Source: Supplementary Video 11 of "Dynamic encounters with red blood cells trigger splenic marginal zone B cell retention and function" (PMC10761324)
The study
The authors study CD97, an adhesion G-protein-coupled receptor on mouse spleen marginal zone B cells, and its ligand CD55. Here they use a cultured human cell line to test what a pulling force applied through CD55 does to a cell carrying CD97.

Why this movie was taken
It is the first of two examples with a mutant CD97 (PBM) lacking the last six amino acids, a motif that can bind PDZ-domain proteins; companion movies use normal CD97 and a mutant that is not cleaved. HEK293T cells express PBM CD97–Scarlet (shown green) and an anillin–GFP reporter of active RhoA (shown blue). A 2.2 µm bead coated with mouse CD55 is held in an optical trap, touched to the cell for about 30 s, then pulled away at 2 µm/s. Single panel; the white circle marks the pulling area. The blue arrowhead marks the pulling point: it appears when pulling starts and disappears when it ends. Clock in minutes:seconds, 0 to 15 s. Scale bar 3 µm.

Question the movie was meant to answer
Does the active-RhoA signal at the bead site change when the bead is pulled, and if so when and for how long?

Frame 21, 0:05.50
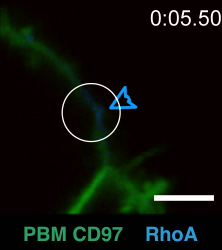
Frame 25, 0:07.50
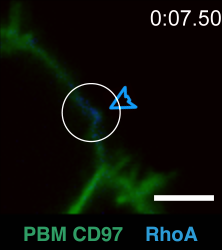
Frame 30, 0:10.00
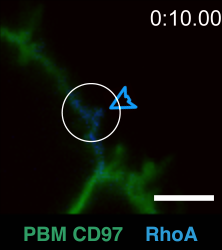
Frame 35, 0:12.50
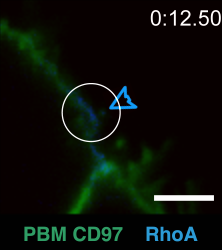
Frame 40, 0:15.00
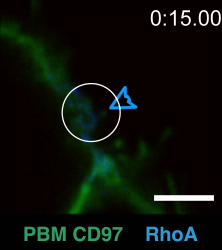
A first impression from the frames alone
Active RhoA extends in one direction, from the bead site toward the cell-cell junction. Seen: from about 8 s reporter fills the stretch of about 1.5 µm between bead and junction and stays there, whereas the upper flank brightens only briefly at 8-8.5 s. Simple diffusion from the bead should spread roughly equally both ways. Inference: tension may be concentrated between two anchors (bead and junction), or the junction may supply RhoGEFs and meet the bead zone halfway.

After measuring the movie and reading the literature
Pulled cell lights up toward its neighbour
In one of one cell where it could be seen clearly, active RhoA appeared where a bead was pulled and about 3 s later also filled the membrane toward the neighbouring cell and their meeting point, while membrane equally far on the other side barely changed; why is untested.

No control can say that the pull caused this: there is no pull-free or isolated cell, and the one companion movie that could repeat it, a WT cell with a junction in view, does not clearly do so. What follows is one cell.

In that cell, pulling a CD55 bead switched on the RhoA reporter at the bead, as the paper says. The first reader saw the signal then fill only the side facing the neighbour. That is in the pixels. I traced the cell edge and plotted reporter and CD97 against distance from the junction. The bead centre is 3.0 µm from it. At 5.5-7.5 s, membrane 2.0-2.5 µm from that centre was equally dim on both sides (101 and 90); at 9-11 s the junction side was 372 and the free side 65, with CD97 similar (482 and 432). In the lower stretch, CD97 stayed flat while the reporter rose 2.5- to 3.9-fold, so focus is unlikely. Clipping of weak blue may exaggerate the contrast. Nearer the bead the sides already differed before 8 s, and the lower shoulder was rising before the arrowhead.

"Extends from the bead" is not resolved. The bead zone's edge held near 1.4 µm, then the stretch and the junction rose together at 8-9 s. The junction kept rising and signal entered the cell-cell boundary while the middle dimmed. I favour two sites, bead and junction, over a front from the bead, at about 42%. Tension, RhoGEF supply and which cell responds are untested. The neighbour was already moving.

Repeats: 0 of 5. In WT Video 7 a corrected, overlay-masked line detects the bead pulse (212 at frame 40), but the stretch rises no more than CD97; its junction end brightens late, also with CD97 and moving puncta. My earlier line there was contaminated by the drawn circle and is withdrawn. Video 12 has no junction in view and spreads around its bead's dark zone. In the T419G movies the limbs do not brighten.

The paper measures one region at the bead, yet Fig. 6g shows blue reaching the junction at 10 s without comment. Junctional RhoA zones and bistable fronts are known (PMC5362241); membrane tension does not travel micrometres in HeLa cells (PMC11580022), which weighs against simple membrane tension if HEK cells are alike. I found no report of a receptor pull lighting a nearby junction within seconds, in open papers only. A lead from one cell.

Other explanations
1. Spontaneous junction or neighbour RhoA activity, not caused by the pull (27%). For: n = 1; neighbour protrusions rearrange from 6.5-8 s; no repeat in Video 7. Against: starts about 3.5 s after the pull and joins the bead zone.
2. One-way spread or fast front from the bead (20%). For: bead first, lower shoulder already raised at 4-6 s. Against: bead zone edge holds near 1.4 µm, then stretch and junction rise together; simple diffusion would not leave the mirrored side at 65 vs 372.
3. Focus, folding or display clipping (8%). For: contour blurs after 13 s; black level clipped. Against: CD97 in the lower stretch flat (x0.93-1.00) while blue rises x2.5-3.9. CD97 is not an inert dye.
4. Recovery from trap bleaching or shadow (3%). For: explains CD97 return at the bead; the half-depth dark zone (1.4-4.65 µm) overlaps the upper part of the stretch. Against: the junction and 0.2-1.3 µm lie outside it.

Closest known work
Nearest opened: PMC5362241. Same: an anillin-derived (AHPH) reporter shows RhoA zones at epithelial cell-cell junctions, with a model of bistable fronts opposed by cortical flow. Differs: no local pull or receptor, minutes to hours. Left as new: a one-sided, seconds-scale rise at a junction about 3 µm from a pulled receptor site, in 1 cell.
PMC10761324 (source, opened): same cell in Fig. 6g; bead-site activation only.
PMC11580022 (opened by passages): tether pulling; membrane tension does not propagate over micrometres in HeLa cells within minutes but equilibrates in seconds in a neuronal terminal. No RhoA; HEK293T not found.
PMC12384904 (opened by passages): CD97 cleavage and force signalling; no spatial RhoA in the passages read.
Seen as search openings only, not opened: PMC11335210 (RhoA at adherens junctions via PKP4), PMC5309899 (local optogenetic RhoA raises traction and intercellular tension), PMC4549648 (local optical-tweezer stimulus with RhoA imaging in growth cones; chemical cue), PMC11888364 (tricellular junctions under tension).

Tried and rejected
Correction: my first Video 7 line test ran across the white circle, so its flat value near 25 was partly overlay; I withdraw it. A masked automatic trace lost the membrane in some frames. A fixed masked line replaces both: the bead-site pulse is detected (99 at frame 37 to 212 at frame 40; pre-pull mean about 24), so the test can see a real case. Stretch 1.2-2.0 µm: blue 54 before pulling, 69-108 at frames 37-45, but CD97 rose as much (169 to 326-383). End nearest the junction, 0-0.5 µm: blue 100 to 178, later 436 and 713, with CD97 339 to 581, 954 and 1437, plus moving puncta; ratio rises from about 0.3 to 0.5, so a late junction-end rise is not excluded there.
Video 12: left limb 353 and 344 vs right 187 and 121 at frame 29, but the dark zone is centred near -2 µm on the left, so the spread is around the bead.
T419G boxes before/after pull: Video 9 bead 4.3/4.0, limbs 3.2/2.9 and 6.6/4.6; Video 10 bead 2.1/3.4 (CD97 9.6/12.1, so a small rise), limbs 1.5/0.6 and 4.6/1.8.
Also rejected: focus, duplicated frames, ordered travelling front.

